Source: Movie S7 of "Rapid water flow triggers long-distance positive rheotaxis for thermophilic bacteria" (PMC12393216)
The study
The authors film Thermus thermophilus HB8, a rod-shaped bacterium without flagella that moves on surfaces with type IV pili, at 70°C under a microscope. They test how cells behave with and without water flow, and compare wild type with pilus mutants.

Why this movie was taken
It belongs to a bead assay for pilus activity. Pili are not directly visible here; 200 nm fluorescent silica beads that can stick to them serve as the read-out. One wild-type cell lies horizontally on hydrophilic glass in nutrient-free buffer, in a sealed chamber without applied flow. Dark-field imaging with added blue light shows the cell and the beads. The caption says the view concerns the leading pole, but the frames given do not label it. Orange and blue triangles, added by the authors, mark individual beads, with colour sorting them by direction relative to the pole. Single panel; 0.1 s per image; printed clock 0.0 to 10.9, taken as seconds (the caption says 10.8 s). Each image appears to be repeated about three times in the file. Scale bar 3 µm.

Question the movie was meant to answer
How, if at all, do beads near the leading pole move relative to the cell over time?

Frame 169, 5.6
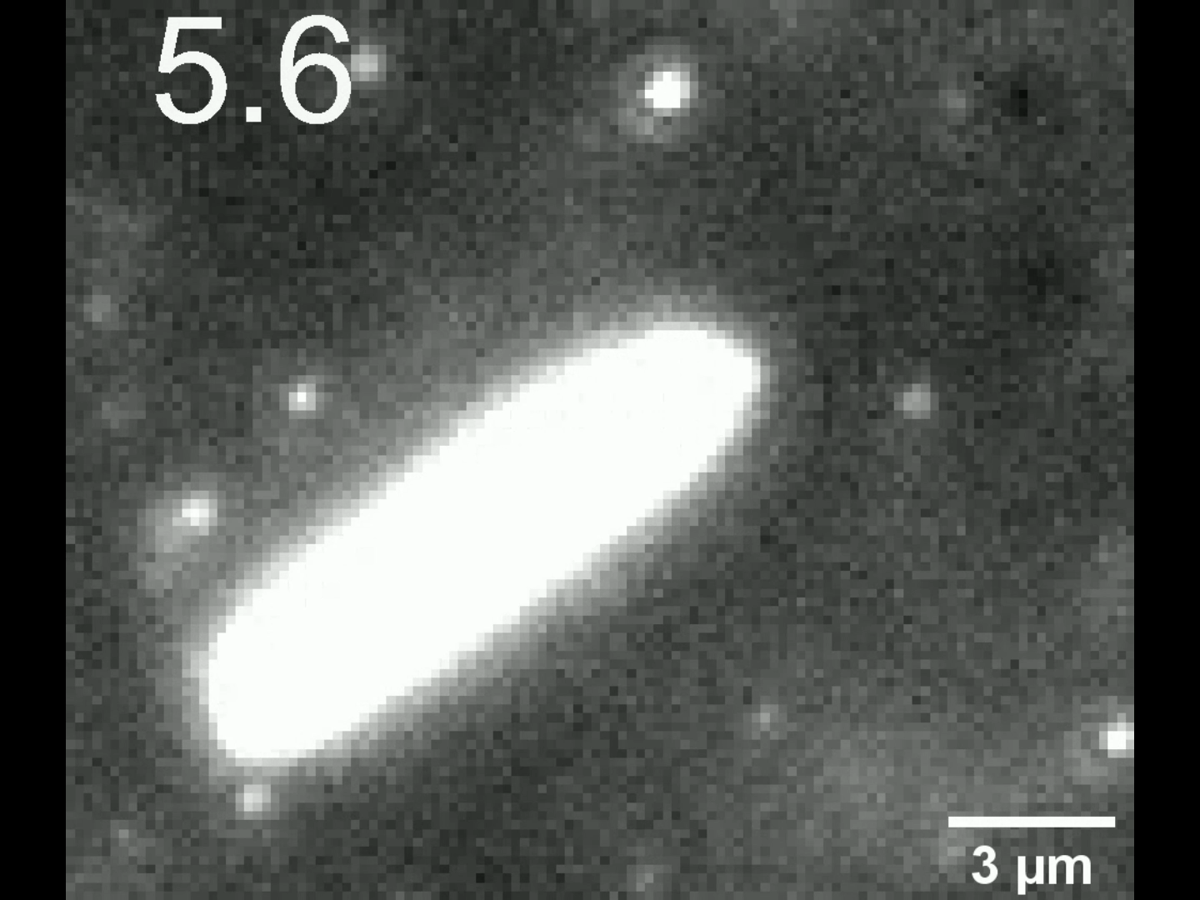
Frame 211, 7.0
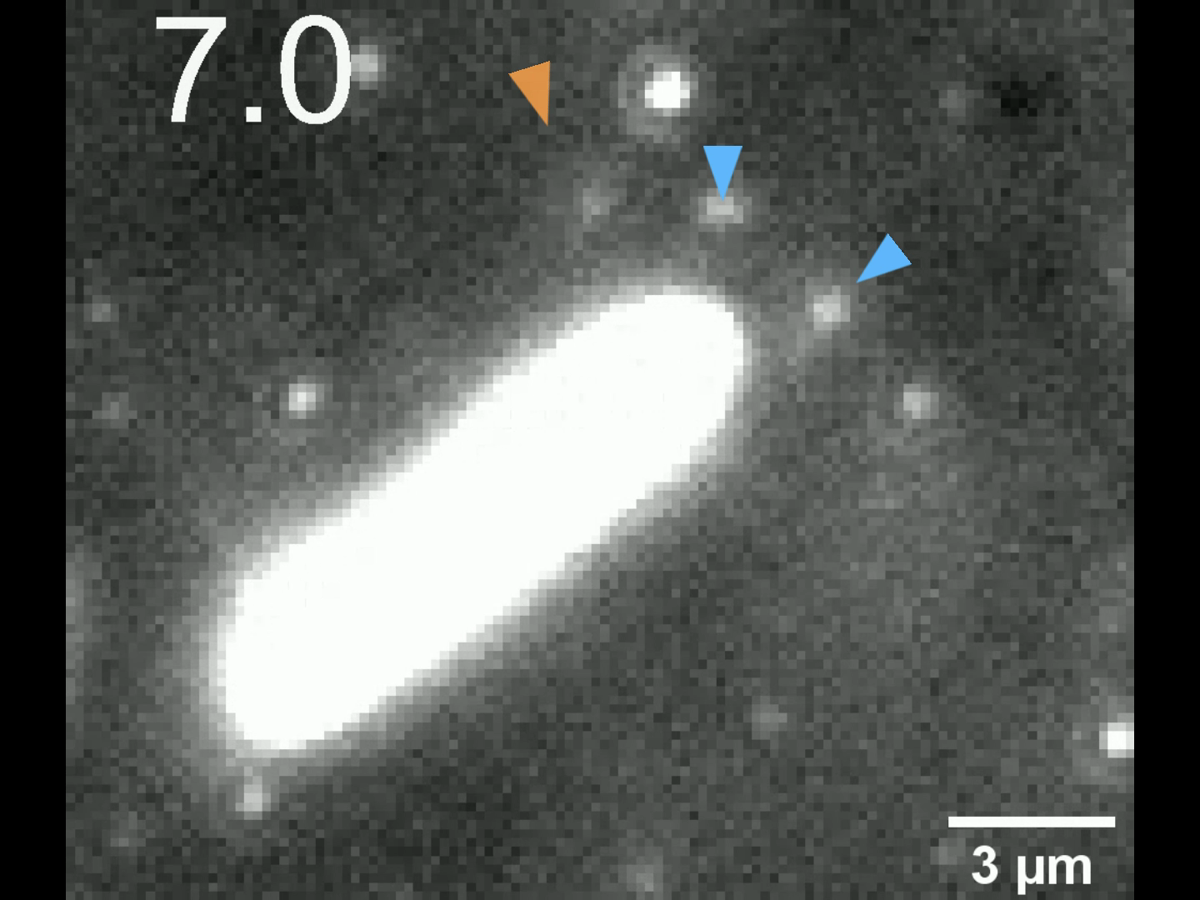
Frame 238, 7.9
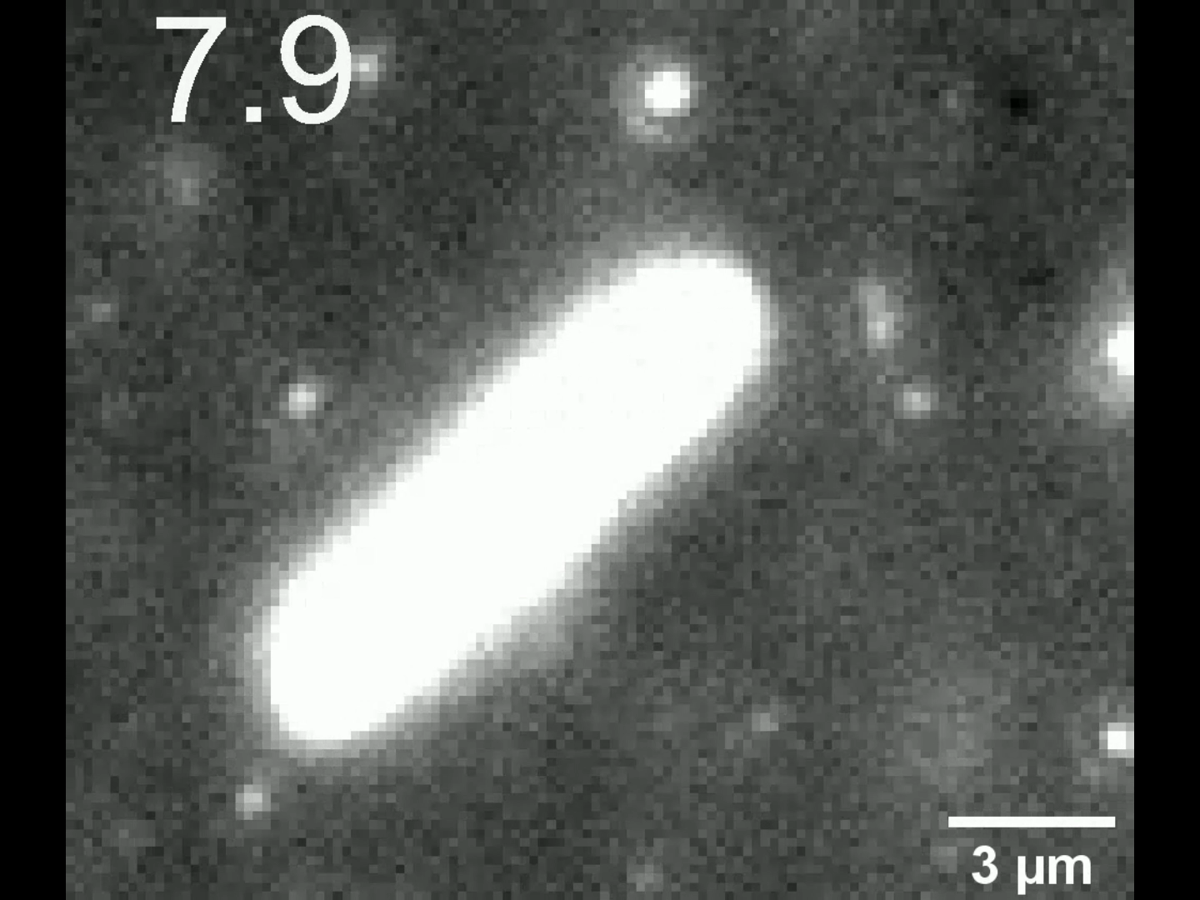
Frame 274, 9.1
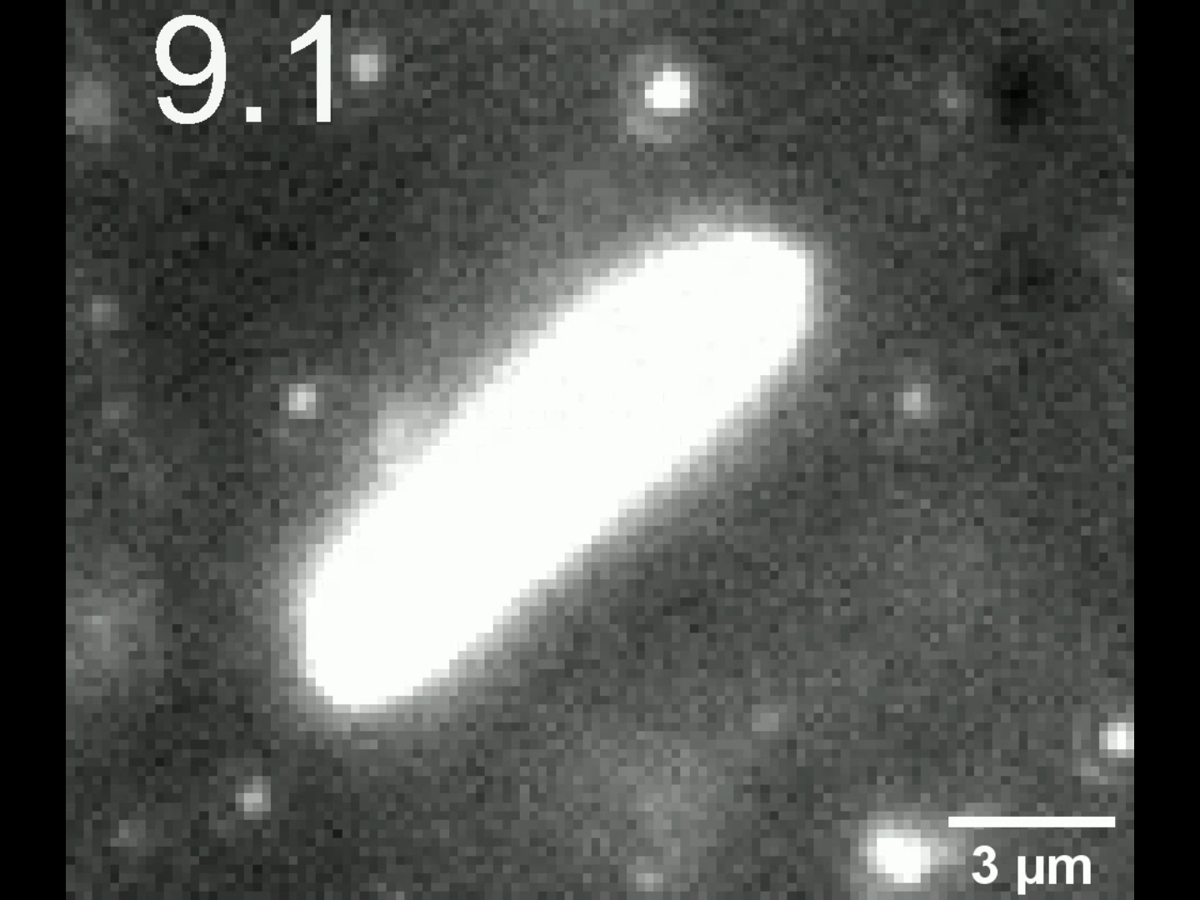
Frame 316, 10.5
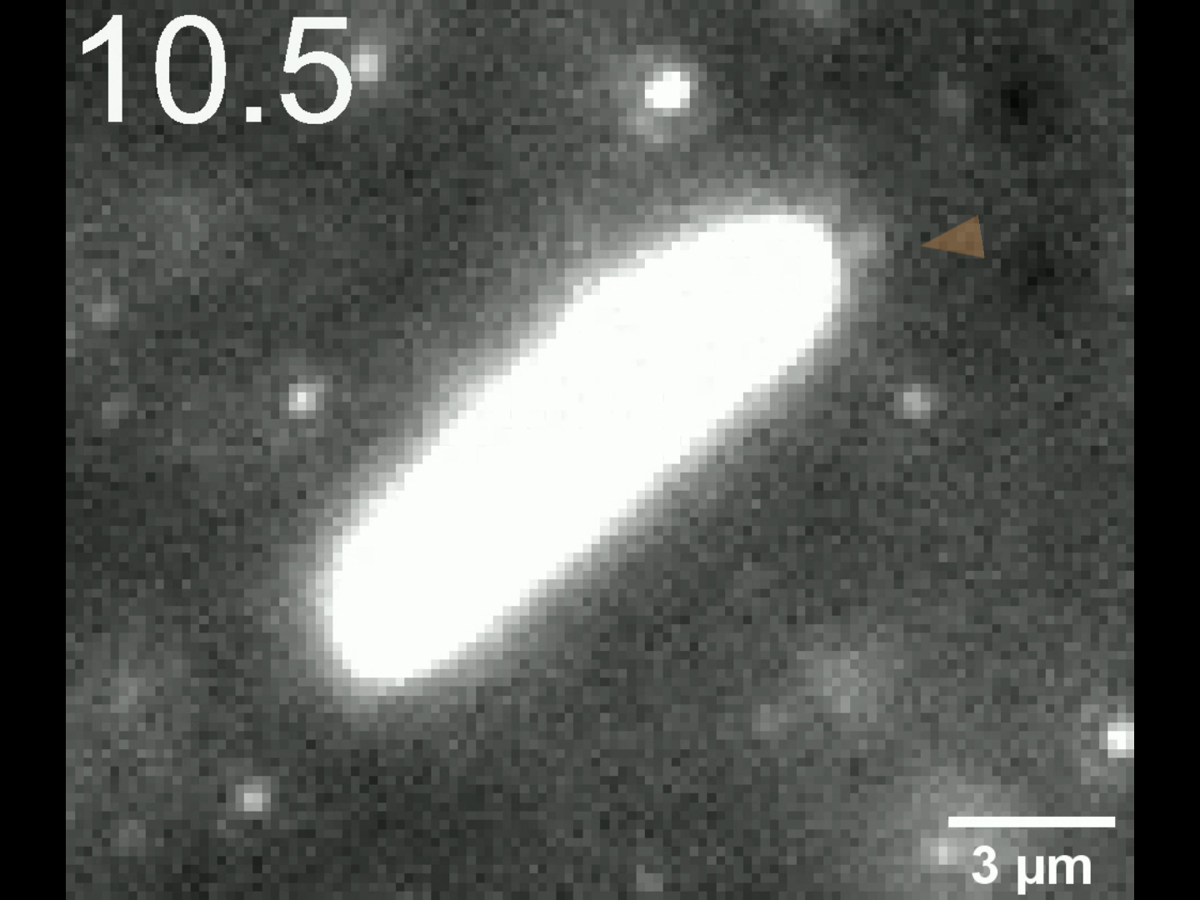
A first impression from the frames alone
A bead waits about 2 µm from the leading pole, swings around it at nearly constant distance, then comes straight in. Frames: from about 7.0 to 8.1 one bead, double-looking at times, stays roughly 1.8-2.1 µm from the pole. At 7.9-8.1 it sweeps about 1.3 µm around the pole. It then closes the gap almost radially and merges by about 8.6-8.7, at about 3 µm/s, while the body advances far more slowly. Knowledge: the speed is close to the 3 µm/s retraction reported for this species [PMC12024867], and a free 200 nm bead at 70°C should wander several micrometres in a second. Inference: an extended type IV pilus held the bead, paused, pivoted or bent at its base, then retracted. This would separate capture, dwell and retraction in one event. That the same bead is seen throughout is assumed.

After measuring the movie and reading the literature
Tethered bead lingers, swings, then is reeled in
In one event in one cell, a tiny bead, probably stuck to one of the bacterium's unseen hair-like pili, stays near 2 micrometres from the cell end for about 0.8 seconds while jiggling sideways, and is then pulled in at about 3 micrometres per second, a kind of outward-then-inward event that the paper already plots.

What could not be tested comes first. The files hold no bead movie of a pilus-less or PilT1-less cell, and pili are not labelled, so the tether and its motor are inferred. The test for a true pause came out undecided. Everything below is one event in one cell.

Thermus thermophilus pulls itself along with pili too thin to see here. The authors let fluorescent beads stick to them. The first reader singled out one bead that seemed to wait, swing and rush in.

The motion is real. Each image is stored three times, with no splice. Tracked image by image, the bead is 1.6 µm from the cell outline at 7.0 s, about 2.0 µm from 7.2 to 8.1 s, then closes at roughly 3 µm/s and merges by 8.6 s. A bead stuck to the glass stays put. Just before the run the bead moves about 1.1 µm sideways, nearly all in one 0.1 s step.

A tether is the only comfortable explanation: 0 of 40,000 simulated free beads stayed within so narrow a distance range. Sideways steps exceed radial ones by 1.6 to 3 times, depending on where the pilus is assumed to start. The inward speed matches the paper's retraction speed.

Several measurements go against the reading. Distance to the outline is flat, but distance to the pole tip grows at 0.5 µm/s, and three of five assumed starting points also give growth, so slow extension is at least as likely as a pause. Capture was not seen; the authors mark the early part as outward movement. The swing is within reach of thermal motion of a hinged filament, so no active pivot is needed. A second bead fades nearby at 7.2-7.3 s, leaving a small chance of a swap, and the spot brightens during the run. The other event tracked in this movie has no comparable hold.

It does not repeat cleanly in two other movies. The ΔpilT2 movie S9 has a similar-looking event, but two beads are present and detection has gaps. Movie S8, seen on one sparse sheet, showed no clear hold.

The paper already shows this kind of event. Figure 4B draws a bead zigzagging outward, swinging at the turn and coming back; Figure 4C includes plateaus before retraction. Dwell and lateral motion are not quantified in the passages read; Figure S11's image could not be opened. The nearest other paper opened, on Thermosynechococcus, has the same bead assay with a ΔpilB control. The finding is an ordinary example of the assay.

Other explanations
1. Slow, uneven extension rather than a pause (about 50%): pole-tip slope 0.50 µm/s, and 3 of 5 assumed bases (-60 to 0°) give 0.44-0.62 µm/s, within the paper's 1.01±0.62. Against: outline slope 0.06 and +30° base -0.12±0.12; that base lies near the line of the inward run, but the bead curves at merging and the halo hides the true cell edge.
2. Two beads swapped at 217-220 (about 10%): a second bead fades then. Against: no doubling of intensity, no rival spot after 226. A swap would shorten the hold, leaving a linger from 7.3 s.
3. Bead held by two pili, the swing being release of one (about 10%): fits one large step followed by a straight run. Against: similar lateral steps occurred earlier; thermal motion suffices. Not testable here.
4. Free bead (under 3%): rejected by the simulation (0 of 40,000).
5. Bead stuck to glass (under 1%): moves 0.17-0.94 µm per step; a real stuck bead stays put.
6. Display or drift artefact (under 2%): regular cadence, steady fixed bead.

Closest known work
Nearest: PMC12393216 (source, opened): same assay and event type in Fig. 4B-C. Left as new: only a dwell time and lateral-jitter numbers for one event.
PMC9090330 (Thermosynechococcus, opened): 200 nm beads move toward and away from poles at 1.59 and 2.68 µm/s at 45°C; bead accumulation at the poles is lost in ΔpilB; pilus labelling gives similar rates. It has the pilus-related control missing here, in another species. No dwell in the passages read.
PMC12024867 (review, opened): 1 and 3 µm/s for this species; no dwell in the passages read.
PMC12533971 (Pseudomonas, opened): labelled pili; interrupted or paused extensions were excluded from length measurements, so pauses are known elsewhere.
PMC11656802 (review, opened): extension and retraction motors predicted to compete stochastically for an empty machine; a gap between the two phases would follow (my inference).
Not opened: PMC6581867, PMC9815625, PMC8213720 (search openings only).

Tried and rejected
Automatic spot detection: too many noise peaks at a low threshold, missed the blurred bead in several images at a strict one; replaced by hand-seeded centroid tracking with halo correction, so continuity partly rests on the seeds. Free-bead null: rejected. Active pivot: unnecessary. Strictly constant radius: not supported, depends on the base. Two merged beads as the cause of the double look: no intensity doubling; motion blur is likelier but not proven. Clean repeat in S9: withdrawn, since two beads are present and detection has gaps. Method control: the first S7 event gave +1.12±0.09 and -2.8±0.5 µm/s with the same tracker, close to the published rates.

